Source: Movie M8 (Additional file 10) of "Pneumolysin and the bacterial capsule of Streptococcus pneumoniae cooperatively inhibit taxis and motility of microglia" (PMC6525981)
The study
The authors expose mouse microglia, in acute brain slices, mixed glial cultures and pure cultures, to lysates of Streptococcus pneumoniae. They compare wild-type strain D39 with mutants lacking the toxin pneumolysin (PLY), the bacterial capsule (Cps), or both, to test what each factor does to microglial behaviour.

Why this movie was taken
It is one of a set of movies of isolated microglia (mock, double mutant, each single mutant, wild type), made to look at the cells without astrocytes. Primary microglia from newborn C57BL/6 mouse cortex (over 98% pure) are treated with lysate from the ∆PLY∆Cps double mutant, equivalent to 20 million CFU/ml. Single panel, greyscale transmitted light, with no fluorescent marker. Frames are 30 s apart; 120 frames, so about 60 min. In the paper, time 0 is the first image after challenge, with a minimal gap after treatment. No clock or scale bar is visible in the frames seen.

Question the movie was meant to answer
How do the shape, membrane and position of isolated microglia behave over time during exposure to lysate lacking both PLY and capsule?

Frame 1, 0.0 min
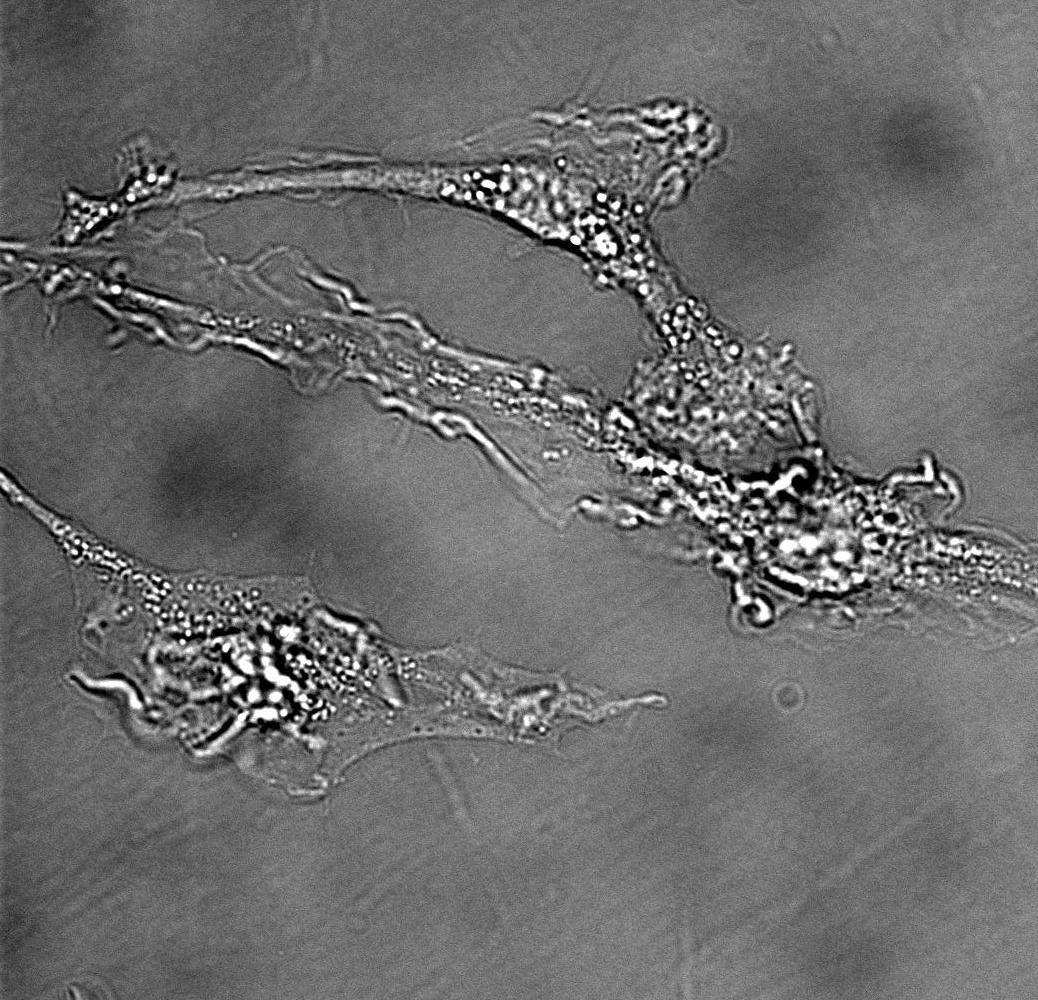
Microglia are the brain's resident macrophages. They sample their surroundings with actin-driven ruffles and lamellae, take up fluid and particles by macropinocytosis and phagocytosis, and sort the cargo through endosomes and lysosomes. Here they are isolated from astrocytes, so any response should be largely their own. The ∆PLY∆Cps lysate lacks the pore-forming toxin and the capsule but should still carry cell-wall fragments, lipoproteins and DNA, which in other work engage receptors such as TLR2 and TLR9. The experiment asks whether these remaining components alter membrane activity, shape or position.

At the first image the cells look alive, adherent and polarized. At least three are in view, with long processes that overlap or touch where the upper cell's broad end meets the granule-rich body of its neighbour. The lower cell spreads a thin lamella, its concave edges strung between adhesion points, while thick, curled folds, probably ruffles, rise over its body and margin. Similar folds run along the middle cell's process. Refractile granules crowd the bodies and processes; without a marker they could be lysosomes, endosomes or lipid droplets. No cell shows the swelling or large blebs expected of gross membrane damage. The ruffling may be culture-induced activation rather than a lysate effect, since no pre-treatment frame is available.

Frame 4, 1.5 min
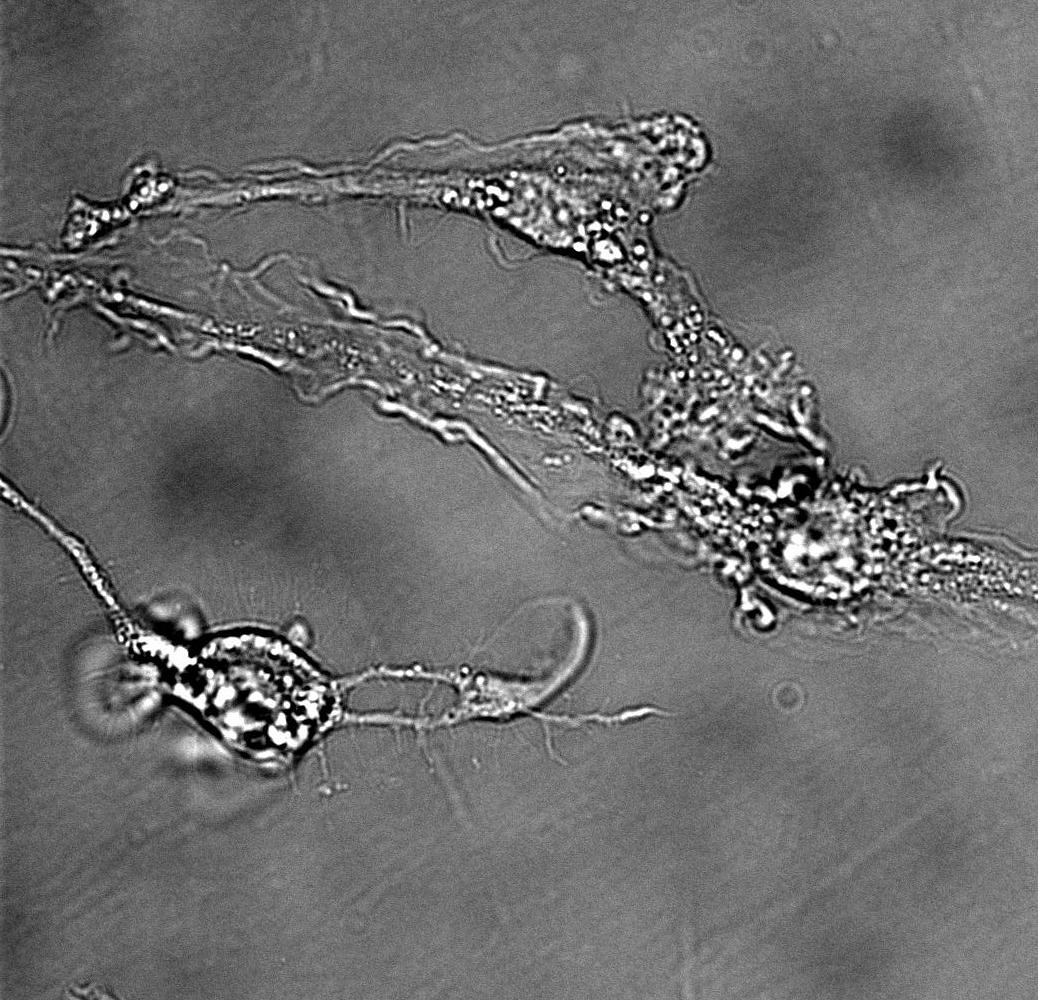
The lower microglial cell abruptly gives up its spread shape. Most of its thin lamella withdraws within 30 s, and by 1 min the body is compact and thick, with its granules packed together. Fine fibres left around it are probably retraction fibres, membrane tethers still anchored at former adhesions. This speed suits actomyosin contraction, likely Rho/ROCK-driven, combined with adhesion release. The distal lamella is reduced to two strands and a small island.

The cell is not simply collapsing: the island raises a flap that opens into a curved sheet by 1.5 min, and out-of-focus folds or blebs rise at the opposite end of the body. Actin-driven protrusion therefore probably continues while the body contracts.

The upper cell extends a ruffled veil along its process, while the middle cell largely holds its shape. Such uneven responses argue against uniform toxicity, but lysate signalling, handling stress or spontaneous contraction could each explain the retraction.

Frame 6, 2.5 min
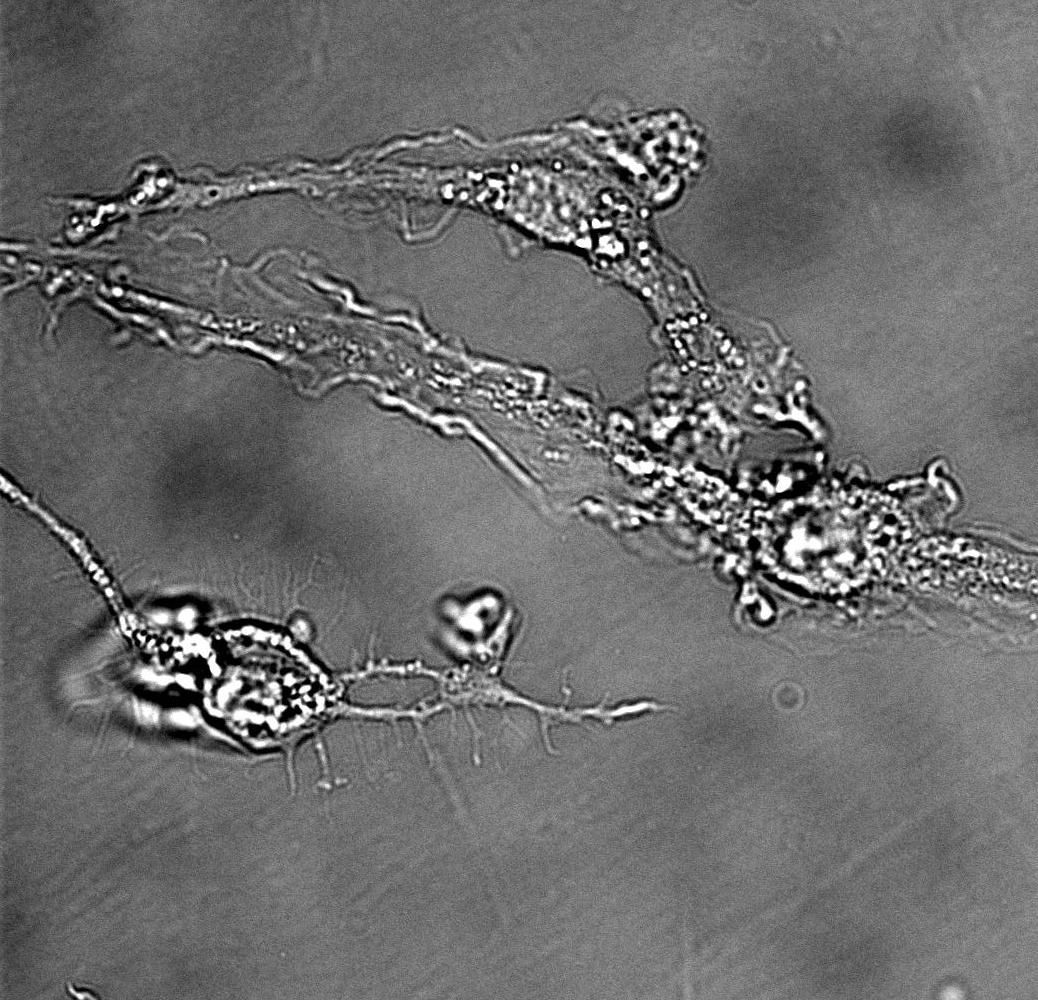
The lower microglial cell has stopped contracting wholesale and now remodels its membrane at both ends, while its body stays in place. The curved sheet on the distal island lifts and folds into an upright lobe by 2.0 min, then into a compact knob on a short stalk at 2.5 min. This fits a ruffle losing substrate support and curling back. Such folds can close into macropinosomes, but no vacuole is seen moving into the cell.

At the opposite end, the raised membrane widens into overlapping sheets that shift within 30 s. That favours actin-driven ruffles over simple blebs. The fibres around the body keep their positions, some branched, supporting retraction fibres anchored to old adhesions. They stand out more strongly than at 1.5 min although the neighbour's granules are equally sharp, so the fibres are probably thickening, not merely coming into focus.

The upper cell's free broad end gathers into thicker folds, and its end touching the neighbour also reshapes. The middle cell's process barely changes, so activity remains local and cell-specific.

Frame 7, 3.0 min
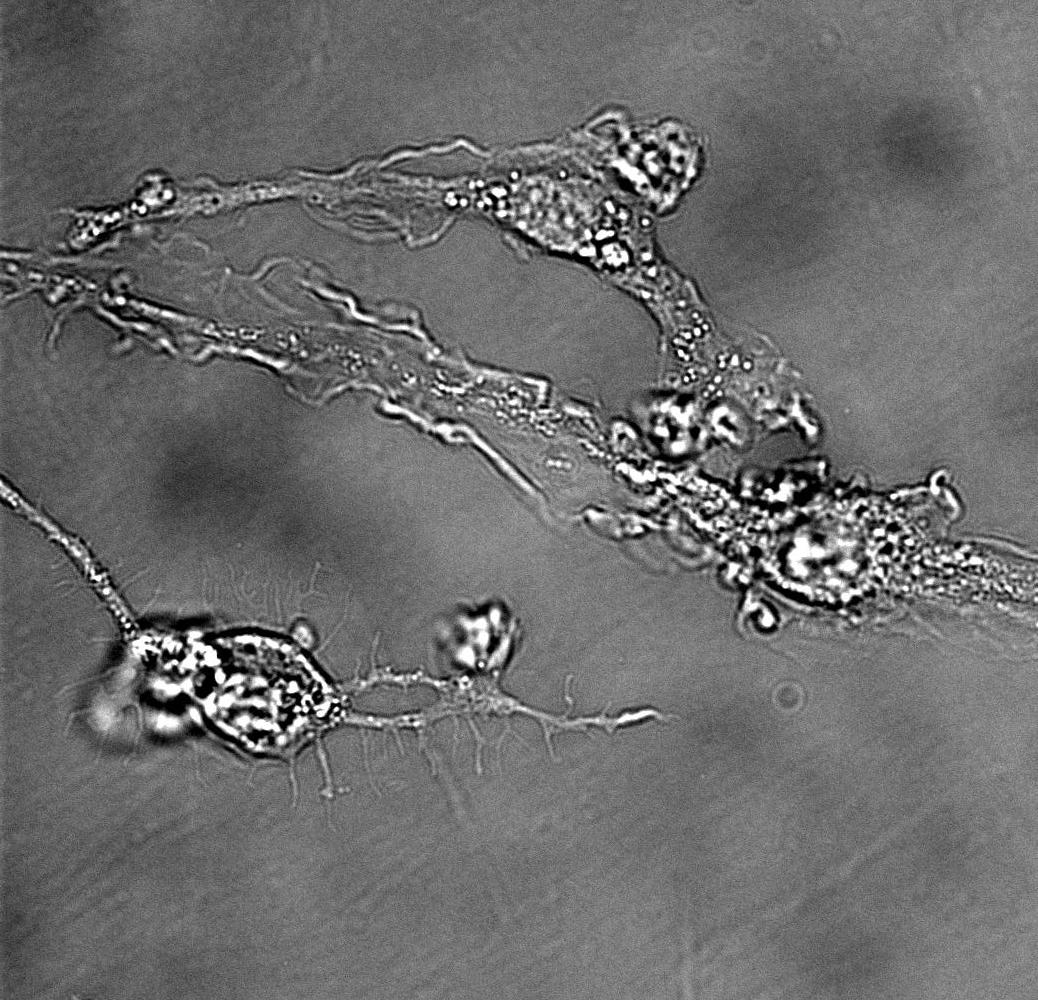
The microglia are now gathering loose membrane folds into compact, crumpled clumps at several separate sites, while their bodies and main processes hold position. On the lower cell, the broad sheets at the process-bearing end draw into thicker lobes closer to the body. Its distal knob becomes a wider, many-folded cluster sitting directly over the island, so it was not a finished structure at 2.5 min. The upper cell does the same at its free broad end, and where it meets its neighbour spread folds round up into two dense clumps.

Ruffles folding back under actin turnover and cortical tension probably explain this. Clustered blebs remain possible because much of this membrane is above focus, and no internalized vacuole can be followed.

The upper cell also spreads a thin, pleated veil beneath its process, so protrusion continues alongside the folding. The lower cell's paired strands persist, and its retraction fibres grow more distinct and branched, where only fine hairs stood at 1.5 min. The old attachments therefore still hold, and membrane is probably flowing back along them. The middle cell's process again changes little.

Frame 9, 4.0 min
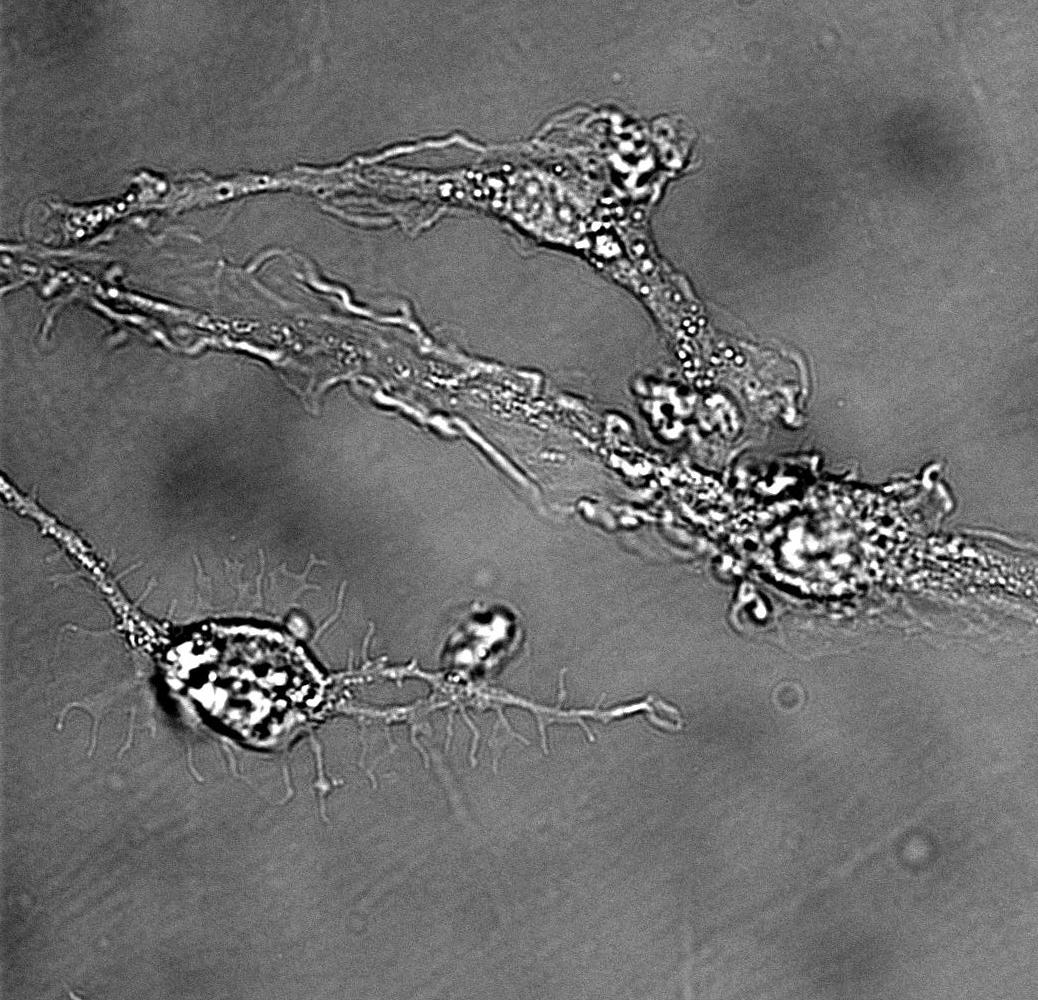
The lower microglial cell has reabsorbed or folded back most of its excess membrane at the process-bearing end, so its body is now a compact, sharply bounded oval. The large raised folds shrink to a rounded lobe by 3.5 min and are no longer distinct at 4.0 min. Actin disassembly with cortical contraction would explain this, whether they were ruffles or blebs, although some membrane may simply lie above focus. Such reversibility argues against lytic damage. Granules now extend into the base of the process. The retraction fibres around the body are thicker still, many with branched or hooked ends, so they are being remodelled as live membrane extensions and are not just passive tethers.

Its distal knob also tightens into a smoother oval, but the far strand tip opens a small looped flap by 4.0 min, so the remnant still protrudes.

The upper cell turns back toward spreading: its free-end clump shrinks as thin veils flatten beside it, and rounded lamellae appear at its process tip and beside the two contact-site clumps. Membrane therefore cycles between folding and spreading. The middle cell only reshapes small marginal folds.

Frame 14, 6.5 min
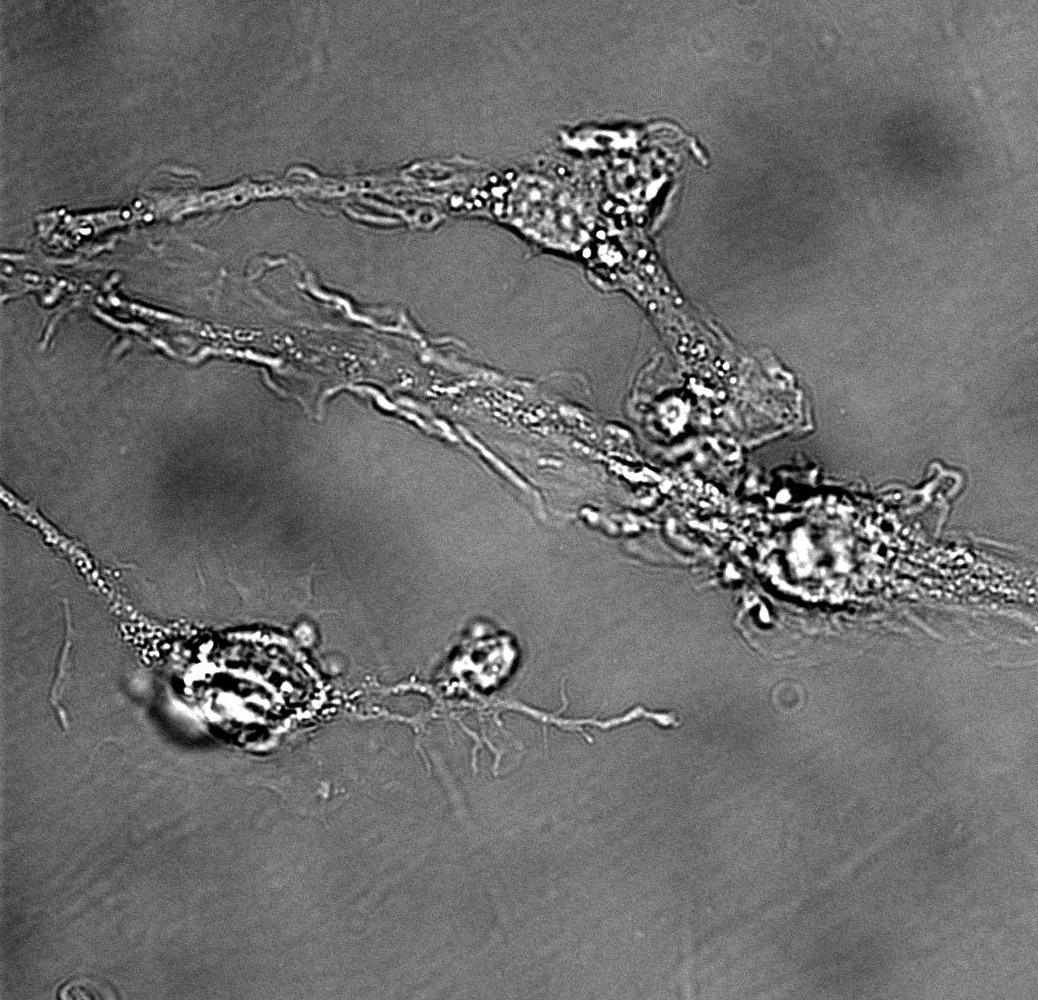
The lower microglial cell begins to respread over its former footprint, apparently using its old fibres as a scaffold. Small flaps open along outer fibres at 4.5 min, and by 5.5 min thin webs join neighbouring fibres on several sides of the body. The fibres around the body then lose contrast, yet at 6.5 min faint remnants stand at the same sites and a star-shaped anchor beside the body remains, while fibres on the distal strand stay distinct. A very thin sheet growing between and over them probably explains this better than breakage, although some fibres may have been drawn in. In other cells, daughters respread along retraction fibres to refill their mother's footprint after division (PMC7614879). The narrow strip beyond the process base looks isolated at 5.0 min but is joined to the cell by fine lines at 5.5 min, so it is probably the sheet's raised edge.

Granules gather at the bases of both processes. At 6.5 min the body surface folds and a new out-of-focus protrusion rises beside the main process, so the quiet spell at 4.0 min was only a pause.

The upper cell keeps spreading a pleated, angular lamella toward its neighbour, while the two adjacent clumps merge into one and then loosen. Its free-end folds reorganize into an upright ruffle as its process-tip lamella withdraws, so protrusion and retraction remain locally controlled.

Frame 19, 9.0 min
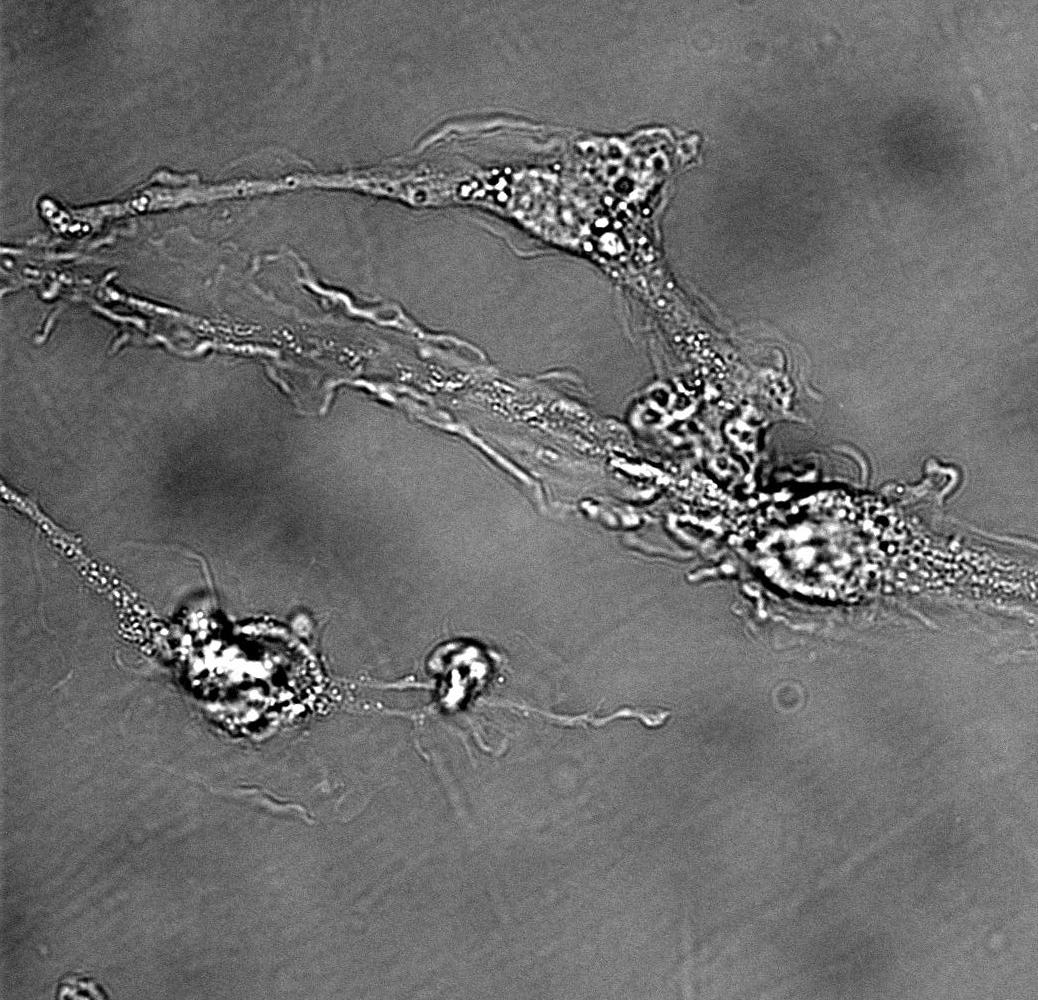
The upper microglial cell now probably converts its ruffles into fluid-filled vacuoles by macropinocytosis. Its upright free-end ruffle flattens from 8.0 min, and several round, dark-centred bodies stand out beneath; similar bodies crowd the contact-site clump as the pleated lamella beside it crumples. This is the strongest hint of uptake so far, although no single fold is seen sealing, and existing endosomes or blebs seen end-on remain possible. A broad thin veil also spreads beside its process at 8.0 min, then curls up along its edge, while the process tip rounds up.

The lower cell continues to respread. Its thin sheet can be traced as a faint margin beside the body from about 7.0 min, with old fibres and the star-shaped anchor still visible within it, which supports growth over the fibres. By 8.5 min a convex front lies beyond that anchor, and at 9.0 min the margins lift into curved ruffles. The strip at the outer edge fades as the sheet flattens there. The cell's raised membrane also moves to the other side of the process base. The distal knob folds again, while the middle cell stays largely steady.

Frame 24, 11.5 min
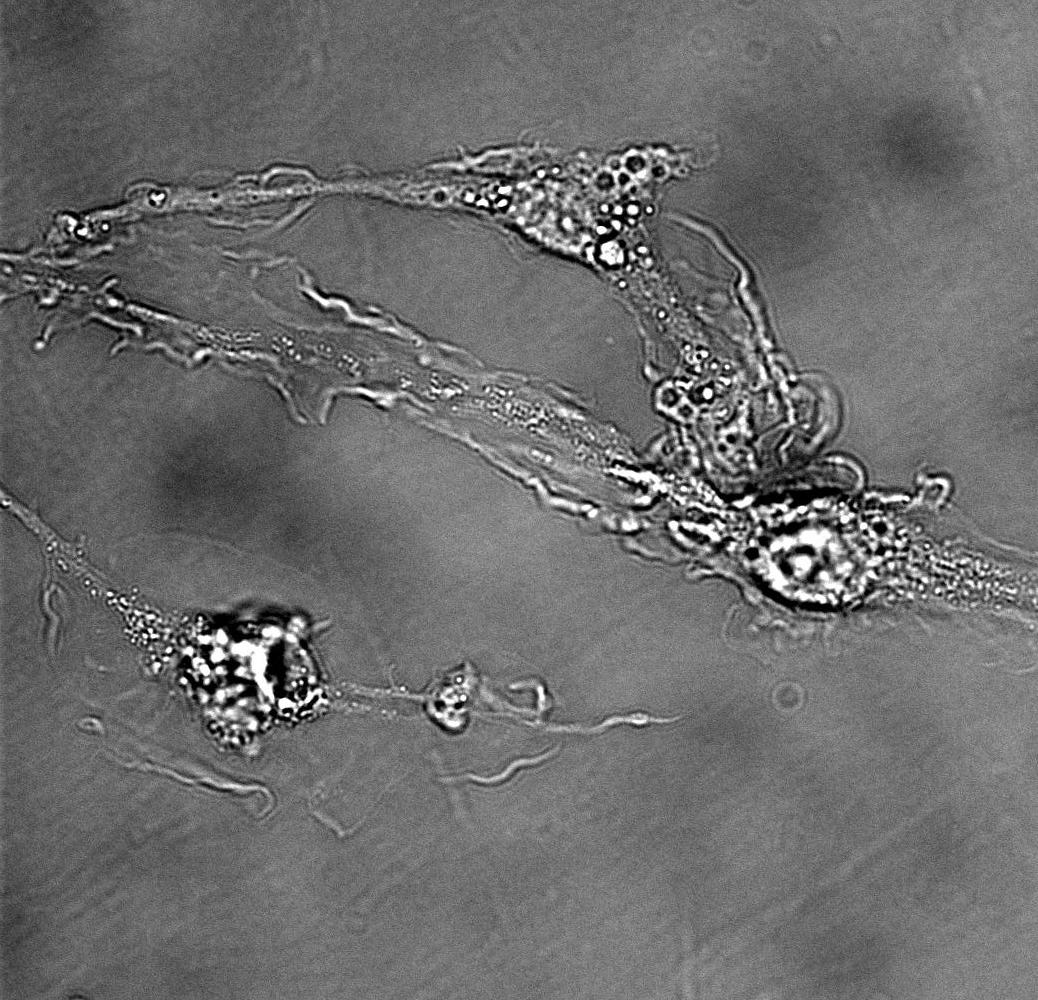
The lower microglial cell keeps respreading, now over a wider arc. A very thin lamella fans out around its still-thick body with a smooth, convex front, and its margin lifts into long ruffles from 9.5 min, then also beside the main process by 11.0 min. This fits Arp2/3-driven actin growth, probably under Rac, regaining ground as contraction eases. The raised lobe at the process base subsides by 10.0 min, and the body's outline becomes more angular, as if pulled by new adhesions. The distal knob loosens too: from 10.0 min it feeds a thin sheet with a folded edge, so this remnant is still motile.

The upper cell raises a broad veil along the arm reaching its neighbour, and by 11.0 min the edge has folded into a long ruffle. Its free-end round bodies persist as distinct, dark-centred circles while the surrounding membrane flattens, favouring internal vacuoles over surface blebs, though their origin by macropinocytosis remains unproven. The contact-site clump likewise resolves into a cluster of dark-centred circles from 9.5 min, lying at the end of the arm, so folded membrane there has probably become vacuoles as well. The middle cell holds its shape.

